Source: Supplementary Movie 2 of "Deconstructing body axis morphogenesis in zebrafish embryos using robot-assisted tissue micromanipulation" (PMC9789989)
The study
The authors use a robotic microsurgery platform to cut, ablate or confine parts of the zebrafish tail, and follow axis elongation, somite formation and segmentation clock dynamics afterwards.

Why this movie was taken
It is part of the basic description of tail explants, to assess how an isolated tail develops without the anterior trunk. Explants were cut from about 15-somite-stage embryos with robot-held microscissors, from somite 11 to the end of the tailbud. They contain notochord, somites, presomitic mesoderm and tailbud. This is one explant, at a late stage (the file description says somitogenesis is complete). It is a single bright-field view with no fluorescent marker; genotype is not stated. The study holds explants in moulded agarose wells, and the outline around this one is probably such a well. Scale bar 50 µm. No clock is printed, and the frame interval and total duration are not stated.

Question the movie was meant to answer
What, if anything, changes in the shape or position of the isolated tail during the recording, and when and where?

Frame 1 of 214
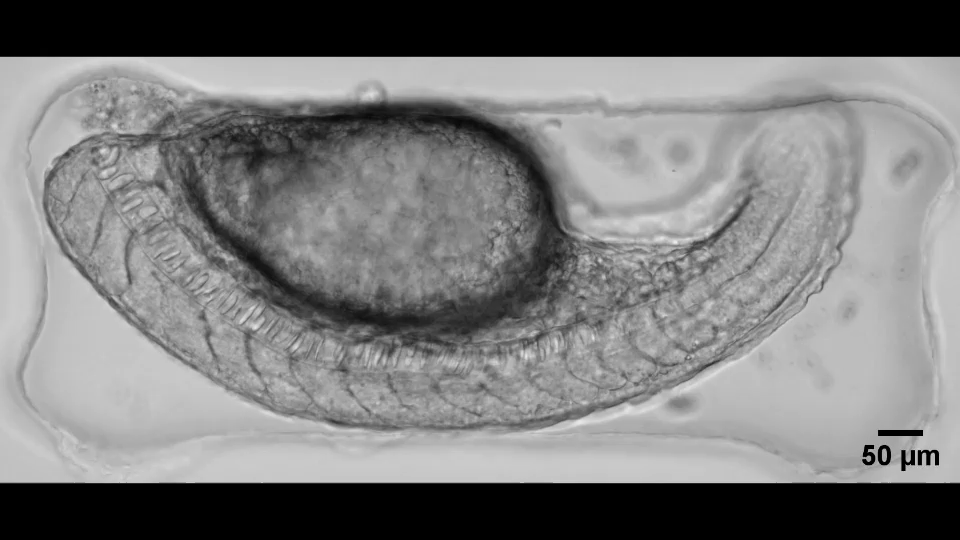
This is an isolated zebrafish tail that has kept building its axis without the head and anterior trunk. Its notochord is the stiff central rod: in zebrafish, inner cells inflate fluid-filled vacuoles against a surrounding sheath, and that pressure helps lengthen and straighten the body. Here the vacuoles are large near the cut anterior end, form a stack of thin discs mid-axis, and become hard to resolve toward the tail tip, fitting the usual anterior-to-posterior order of maturation.

Somites lie dorsal to the notochord on the convex side, and their slanting, partly chevron-like boundaries suggest that segments are being remodelled into muscle blocks. Yolk bulges on the concave ventral side, and the bent tail end now carries a thin, slightly ruffled fin fold. The cut end has a smooth, continuous outline, so skin has probably sealed it, leaving loose cells outside.

With segmentation reported complete, the movie asks what can still move or reshape this tail. Slow notochord expansion or growth would change its curvature gradually; muscle contraction, driven by any retained spinal cord or by the muscle itself, would bend it abruptly and reversibly. The well walls could limit either. One frame shows advanced differentiation, but not yet any motion.

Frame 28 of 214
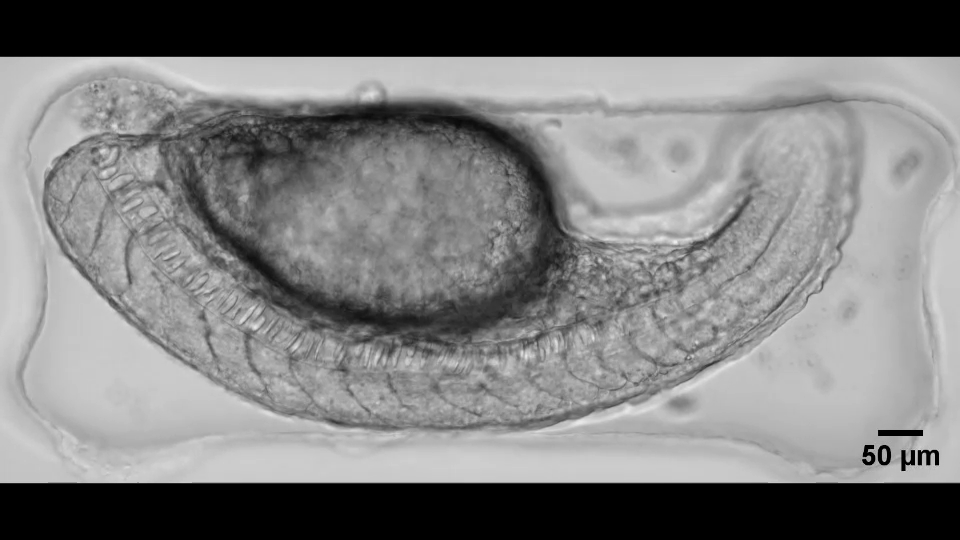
The tail is at rest over this interval: the notochord discs, somite boundaries, yolk outline and even the small ruffles of the fin fold keep their shape and place, and the bend of the axis is unchanged. No somite block shortens, so the muscle produces no visible contraction here.

The stillness also hints at the timescale. In a living tail at this stage, vacuole inflation, fin fold spreading and skin remodelling would probably shift such fine landmarks over tens of minutes, so these frames may span only seconds to a few minutes; growth arrest or poor health would look the same, and no clock decides between them. In whole zebrafish embryos, early spontaneous coiling comes in brief contractions separated by quiet pauses, driven by spinal circuits that do not need the brain. This could be such a pause, but nothing yet shows that this explant can contract.

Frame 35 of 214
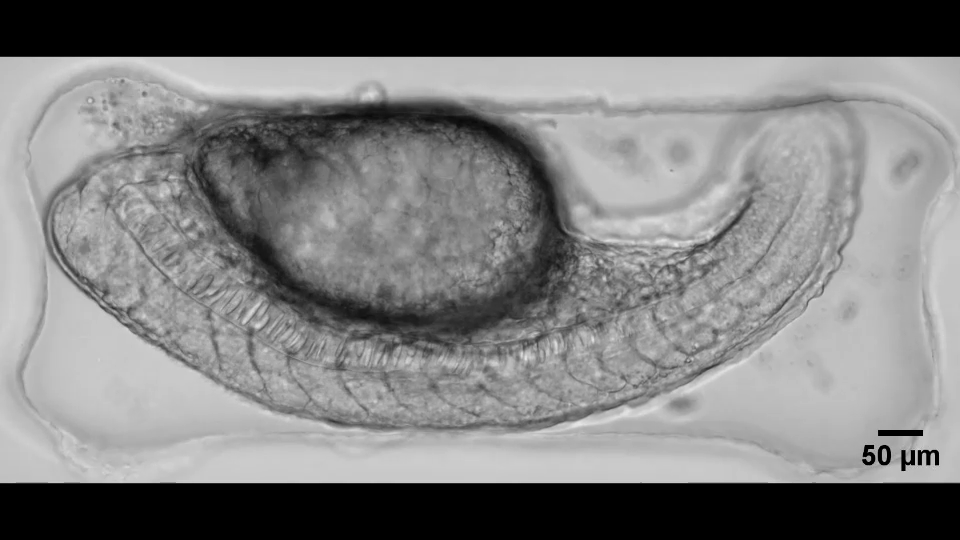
The anterior trunk of the explant now bends, most likely because its oldest muscle blocks are contracting. The start is abrupt: the front is still through frame 29, and within two or three frame intervals it is swinging toward the dorsal side at about 5 µm per interval, a pace it then holds. The front of the yolk is pulled tailward and rounds up. The large front vacuoles and the first myotome boundaries blur or drop out of view, probably because the midline is leaving the focal plane. The mid-axis notochord discs, tail bend and fin fold stay put and in focus, so this is local movement rather than a focus change or drift of the whole explant.

Loss of focus with foreshortening suggests bending or twisting partly out of the image plane. In intact embryos, myotomes on one side contract to coil the body sideways, which in this side view would look similar. The anterior somites matured first, so contraction there fits. Retained spinal motor neurons could drive it, but muscle acting alone, or passive rolling or wound tension, remains possible. No return has appeared yet; a recoil would favour muscle.

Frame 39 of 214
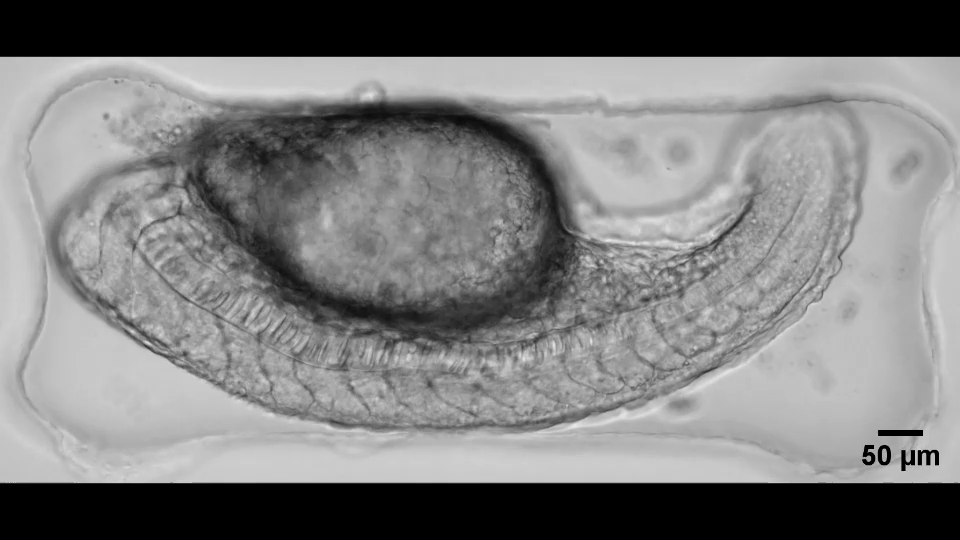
The front of the tail keeps bending out of the plane, with no recoil yet, so the side nearest or farthest from us is probably still shortening. The evidence is in the muscle segments: a curved boundary comes into view across the front of the notochord by frame 36, and a second appears about one segment further back by frame 38. Each continues to the dorsal edge and points forward at notochord level, as myotome boundaries do. The focal plane therefore seems to be slicing through the lateral muscle of successive segments as the midline tilts away.

The swing stays near 5 µm per frame interval and only begins to slow by frame 39, so the pull is close to its full speed for most of this stretch. The skin over the cut end also blurs and shifts about 10 µm tailward, and the loose cells outside move with it, while the mid-axis and tail bend barely change. Such graded spread fits an anterior coil, but passive twisting remains possible until the tissue relaxes or recoils.

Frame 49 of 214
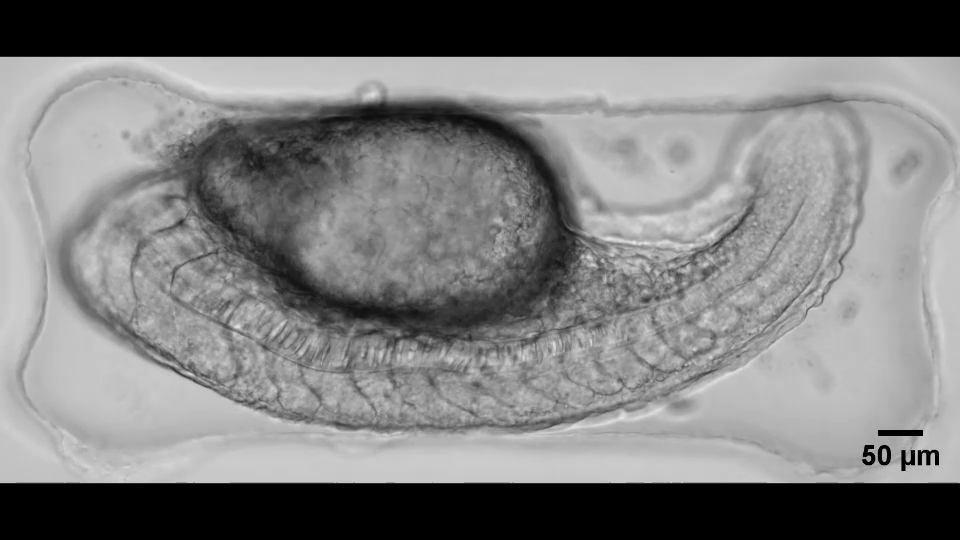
The anterior bend still deepens and spreads tailward by about one more segment, but it is running down: the front's speed falls smoothly from about 3.5 to about 1 µm per frame interval. A third myotome boundary appears faintly across the notochord by frame 41 and is a sharp, forward-pointing chevron by frame 49, while the notochord discs beneath it fade and the foremost boundary softens. The focal plane is therefore probably entering lateral muscle further back as the midline tilts away. The sealed cut end blurs and moves about 20 µm tailward, mostly before frame 45, and the loose cells and front of the yolk follow.

The mid-axis discs hold their place, so this region probably acts as the hinge. An abrupt start followed by a smooth slowdown suits a muscle pull that is now being held, or that has ended while elastic tissue settles. It fits steady growth or remodelling less well. With no clock, the duration of the pull cannot be judged. The boundary-by-boundary appearance need not be a wave of muscle activation, since progressive tilting alone would reveal segments in that order.

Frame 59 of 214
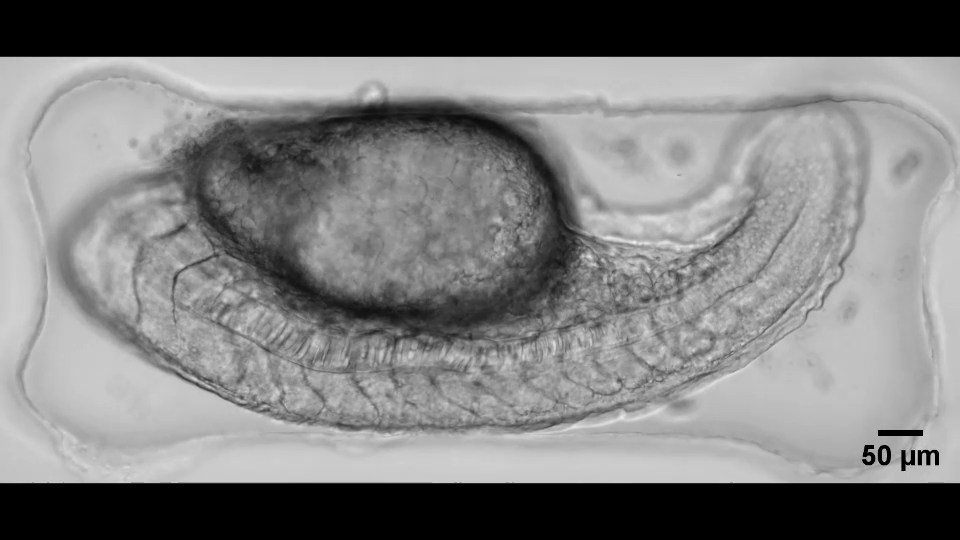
The bend reaches its limit and the front of the tail begins to come back. The cut end slows to a stop by about frame 53–54, then eases outward, reaching about 1 µm per frame interval by frame 59 and regaining roughly 5 µm. The midline one or two segments further back is still tilting slightly in the old direction, so the recovery starts at the free end.

The muscle in view does not visibly shorten. The third myotome boundary keeps its place and its spacing from the one ahead. By frame 54 it reaches past the dorsal edge of the notochord, and it lengthens further by frame 59. Behind it the notochord sheath and foremost discs fade, so the focal plane is still moving deeper into lateral muscle there, while the mid-axis discs and tail bend hold still.

Quick rise, slow approach to a peak and a gentle reversal together resemble a muscle contraction letting go, with elastic tissue beginning to straighten the front. Steady growth or a one-way passive roll would not readily reverse. Release of stored tension against the well still could.

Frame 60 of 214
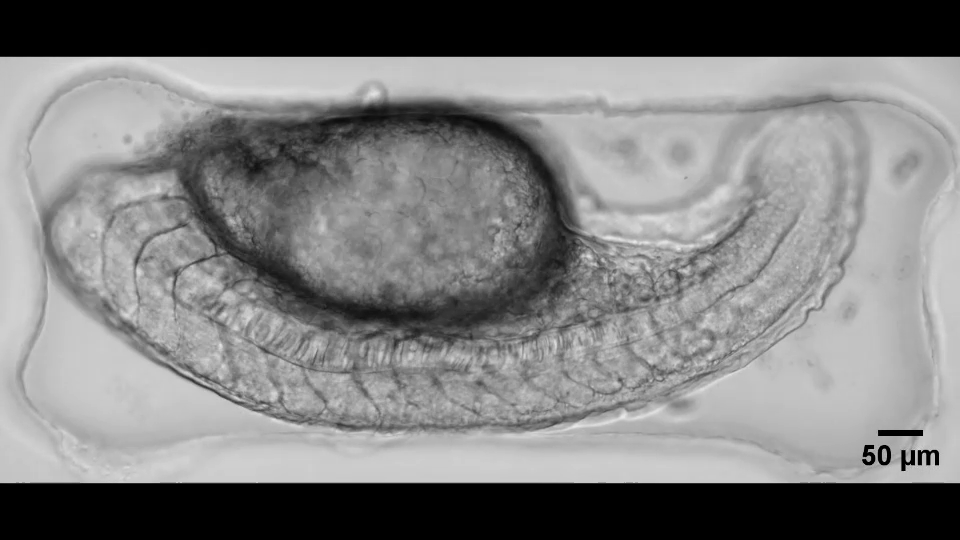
The front of the tail is suddenly back near the focal plane and the cut end, with much of the tilt undone from one frame to the next. The sealed cut end lies roughly 25 µm further outward, close to the well wall, and its skin is sharper. Two myotome boundaries that had blurred reappear as complete, forward-pointing chevrons ahead of the third, which holds its place and so marks the hinge. The front of the yolk is drawn forward too, while the mid-axis discs and main tail bend stay put, ruling out a stage or focus jump.

The starting posture is not restored: the plane still cuts lateral muscle where the anterior notochord was visible at first.

The front was already returning in this direction at about 1 µm per frame interval, and this step is many times larger without any visible acceleration. A loose particle in the fluid behind the yolk has also shifted several micrometres. The recording may therefore skip some time here, so that an ordinary recovery looks instantaneous; a twitch of the opposite side or slipping free of the well is possible but not needed.

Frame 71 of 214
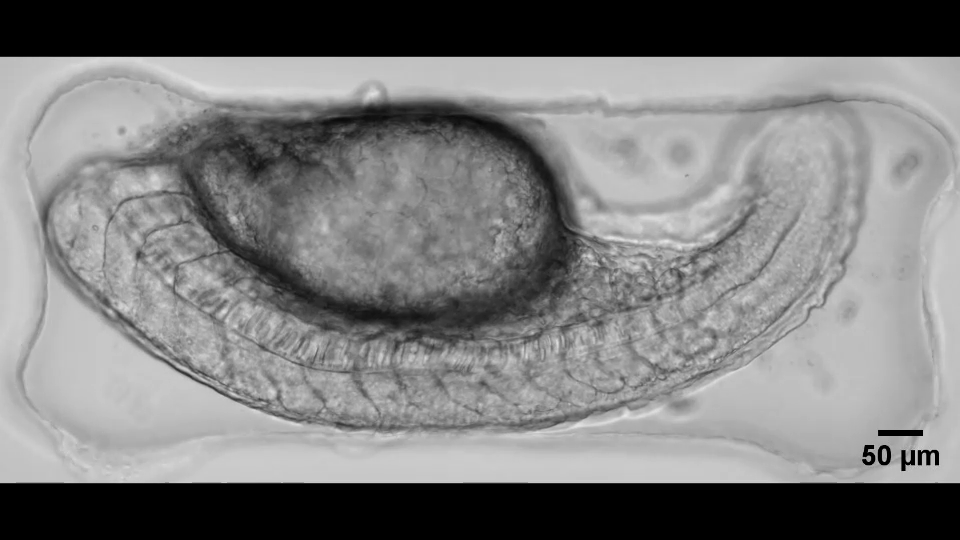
The front of the tail keeps untilting slowly, at about 1 µm per frame interval. This is the same direction and pace as just before the jump at frame 60. The notochord comes back into the focal plane from back to front: by frame 65 its dorsal sheath edge shows just ahead of the third myotome boundary, and by frame 71 it reaches the second, with vacuolated texture beside it. Meanwhile the lower, dorsal arms of these two chevrons thin out, as expected if the plane is leaving lateral muscle for the midline. The skin over the cut end sharpens, while the foremost boundary stays complete, so recovery is still partial.

Equal speeds on either side of the jump fit one continuous recovery with a stretch of time missing from the recording. They argue against a separate fast release that then dies away. The recovery is several times slower than the pull that made the bend, as expected if muscle shortens actively but the stiff notochord and surrounding tissue straighten the body passively. Tissue easing free of the well could add to this.

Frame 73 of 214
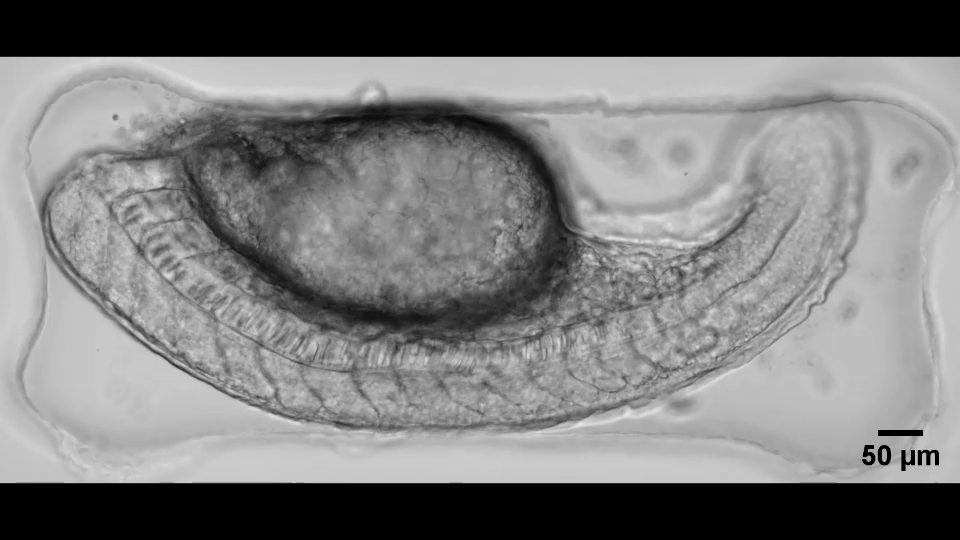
The front of the tail is again displaced toward the midline plane within a single frame interval, in the direction it was already moving. The dorsal notochord sheath is now a continuous line up to the foremost myotome boundary, with vacuolated discs beside it, and the dorsal arms of the three chevrons have largely vanished. The sealed cut end sharpens and shifts by several micrometres, and nearby loose cells move too, while the mid-axis and tail bend stay put.

The ventral arms still cross the notochord's ventral half, so the front probably remains slightly rolled about its long axis.

As at frame 60, a slow return is broken by one large step that simply continues it. Another gap in the recording explains this most simply, so neither step should be counted as a separate muscle event or as sticking and slipping on the well. A real twitch or slip shorter than one frame interval cannot be excluded. The safe reading is that the anterior bend is relaxing by stages we only partly see.

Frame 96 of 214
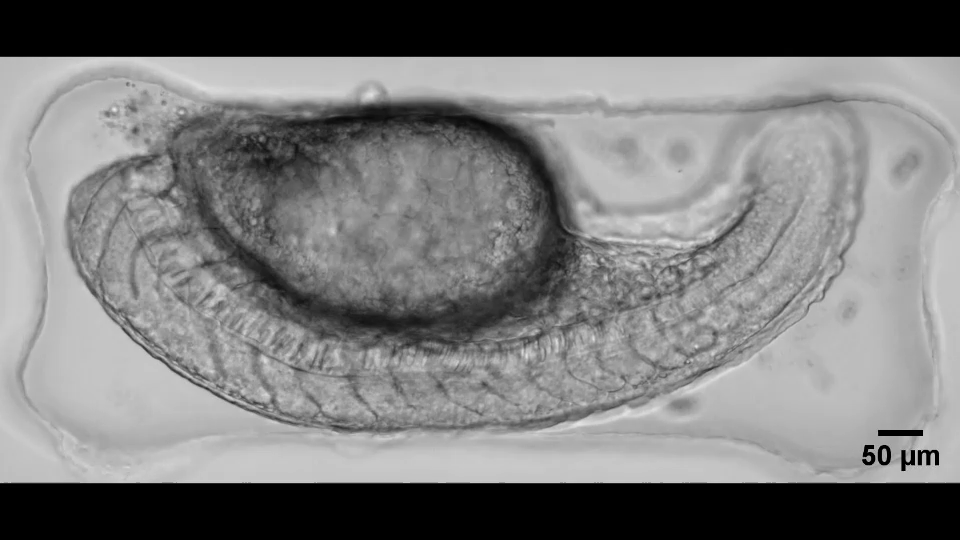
The front of the tail first settles into its straightest posture since the tilt began, then abruptly bends again, most likely by a second muscle contraction. Through about frame 85 the slow untilting continues: the dorsal notochord sheath comes into view almost to the sealed cut end, and the front then barely moves until frame 92. By frame 96 the cut end has pulled away from the well wall by roughly 30 µm, the front of the yolk is drawn tailward and rounds up, and three forward-pointing myotome boundaries cross the front again. The mid-axis discs and tail bend stay put, so the hinge is unchanged.

The pull builds over successive frames, from about 1 to about 10 µm per interval, so it is followed directly and is not a gap in the recording. Passive release cannot easily reload a body that was near rest. One-sided shortening of the anterior myotomes would produce this tilt and foreshortening. The cut end stays sharper than in the first bend and moves more tailward than dorsally, so a different set of myotomes, perhaps on the other side, may be acting. Whether retained spinal neurons or the muscle itself triggers it remains open.

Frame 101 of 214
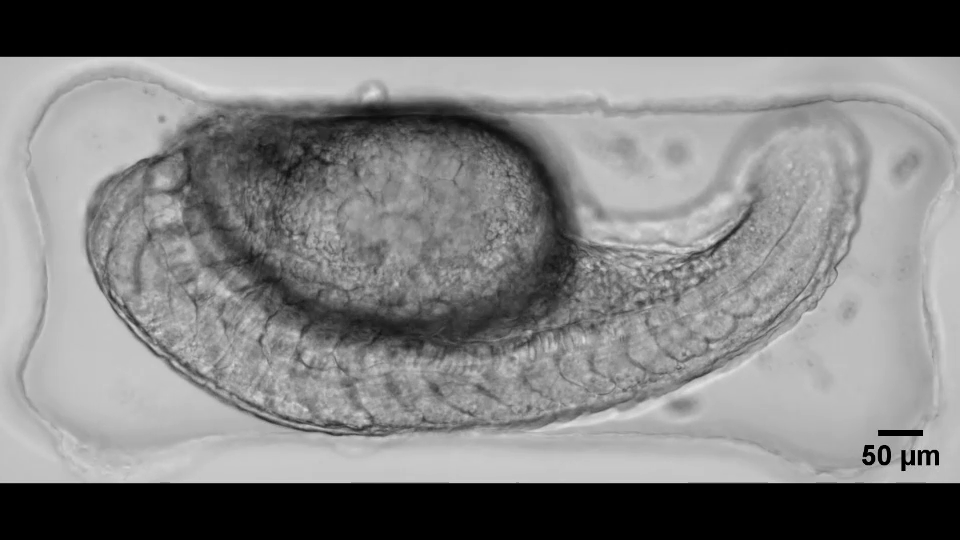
The same pull carries on without a break and now recruits the mid-axis, so the muscle shortening on one side probably spans more segments than before. The cut end moves roughly another 20 µm from the well wall, fast at first and slowing steadily to frame 101. The front of the yolk follows, and the loose cells are drawn toward it and drop out of focus.

My earlier fixed hinge no longer holds: the mid-axis notochord discs blur, the forward-pointing myotome boundaries there extend across them, and cell outlines, probably of the covering skin, appear over the yolk. The body has therefore tilted or rolled as far back as mid-yolk. The hind tail also starts to move, by about 7–8 µm after frame 98, toward the cut end and at first dorsally.

A single continuous rise that slows as it spreads backward resembles one coil contraction. In whole embryos, single coils are one-sided trunk contractions driven by electrically coupled spinal cells on that side (PMC4179717). Some of the mid-axis and tail movement could be passive, dragged by the contracting front; spinal drive remains untested.

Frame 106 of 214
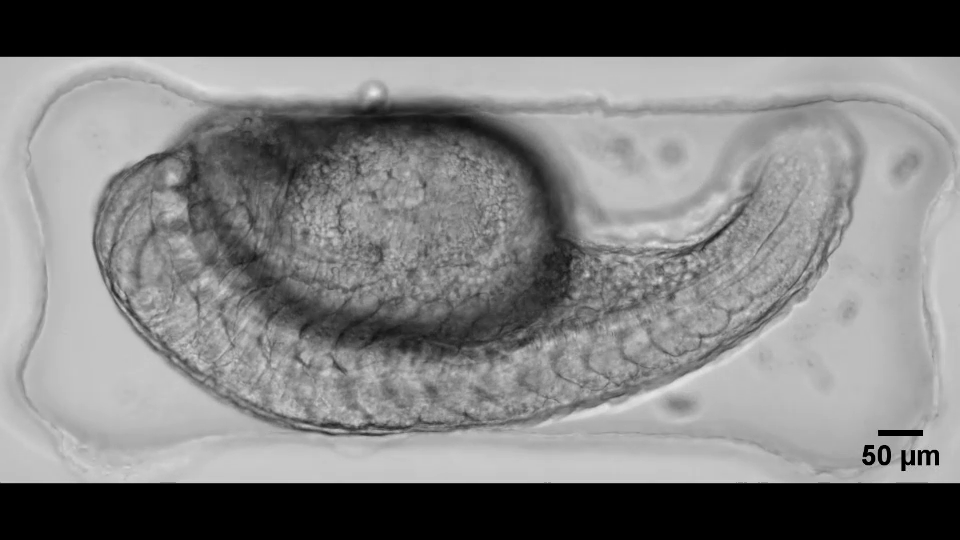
The coil tightens smoothly and now clearly involves the hind part of the axis, as if muscle on one side is still shortening or holding tension along most of its length. The sealed cut end creeps about 7 µm further from the well wall, while the tail region moves about 10 µm toward it, mostly after frame 103. Both ends therefore approach each other, which a drift of the whole explant would not produce.

The notochord discs behind the yolk fade from view while the somite boundaries there persist, so the body is probably bending or rolling out of the plane here too, rather than only shortening along its length. The front of the yolk darkens and develops faint streaks, probably because it and its skin are being compressed or folded.

The tail bend, which began to shift before frame 101, turns from moving dorsally to moving ventrally. It may be passively dragged: its youngest somites keep their size and rounded outlines, with no visible shortening. The slow pace fits sustained tension after the fast pull, or viscoelastic settling.

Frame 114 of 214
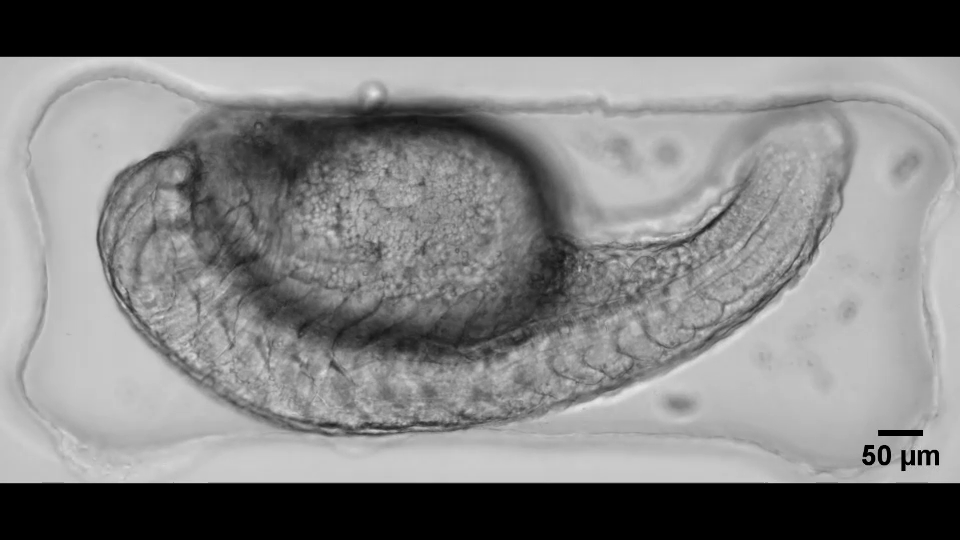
The explant holds its coil and tightens it slowly, as expected if muscle on one side keeps its tension or the body is still settling viscoelastically after the fast pull. The sealed cut end creeps only about 6 µm further from the well wall, while the tail end moves roughly 15 µm toward the cut end and the ventral side, so most of the movement is now posterior. No new jump or relaxation appears.

Body tilt or roll also continues: slanting myotome boundaries stand out more clearly along the dorsal border of the yolk, and a different, finely granular layer of the yolk comes into focus. In the hind tail, the rounded somite borders sharpen but keep roughly their spacing, while the whole region shifts as a unit. These young segments are therefore probably carried by the more mature trunk muscle rather than shortening strongly themselves, although contraction on the far side would be hidden.

The hold already spans about as many frames as the rise. Without a clock it cannot be called long or short against the coils of whole embryos. Sustained contraction and slow recoil limited by the well both remain possible.

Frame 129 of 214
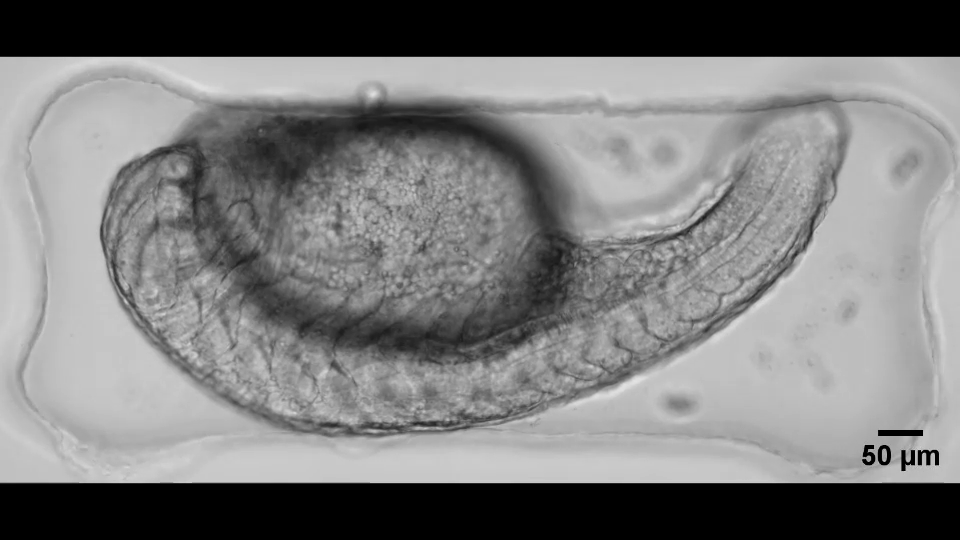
The coil is held without a new pull or any clear recoil, and what remains is a slow adjustment, mainly in the tail. The sealed cut end moves only about 4 µm further from the well wall. The hind somites shift about 10 µm, mainly toward the ventral, concave side, keeping their spacing and rounded borders, so they still appear to be carried rather than shortening strongly.

The tail is probably also rolling or tilting: from about frame 119 the dorsal notochord border becomes clearer as a line separate from the somites, and fine transverse discs appear inside it. This is most likely midline tissue entering the focal plane, not vacuoles newly forming. The dorsal skin and fin fold near the tail tip grow more ruffled, as expected if slack epithelium buckles while the body beneath it bends or foreshortens.

Sustained muscle tension and slow settling of a body braced in the well still fit equally; an uncoiling would favour muscle relaxation, but slipping could mimic it.

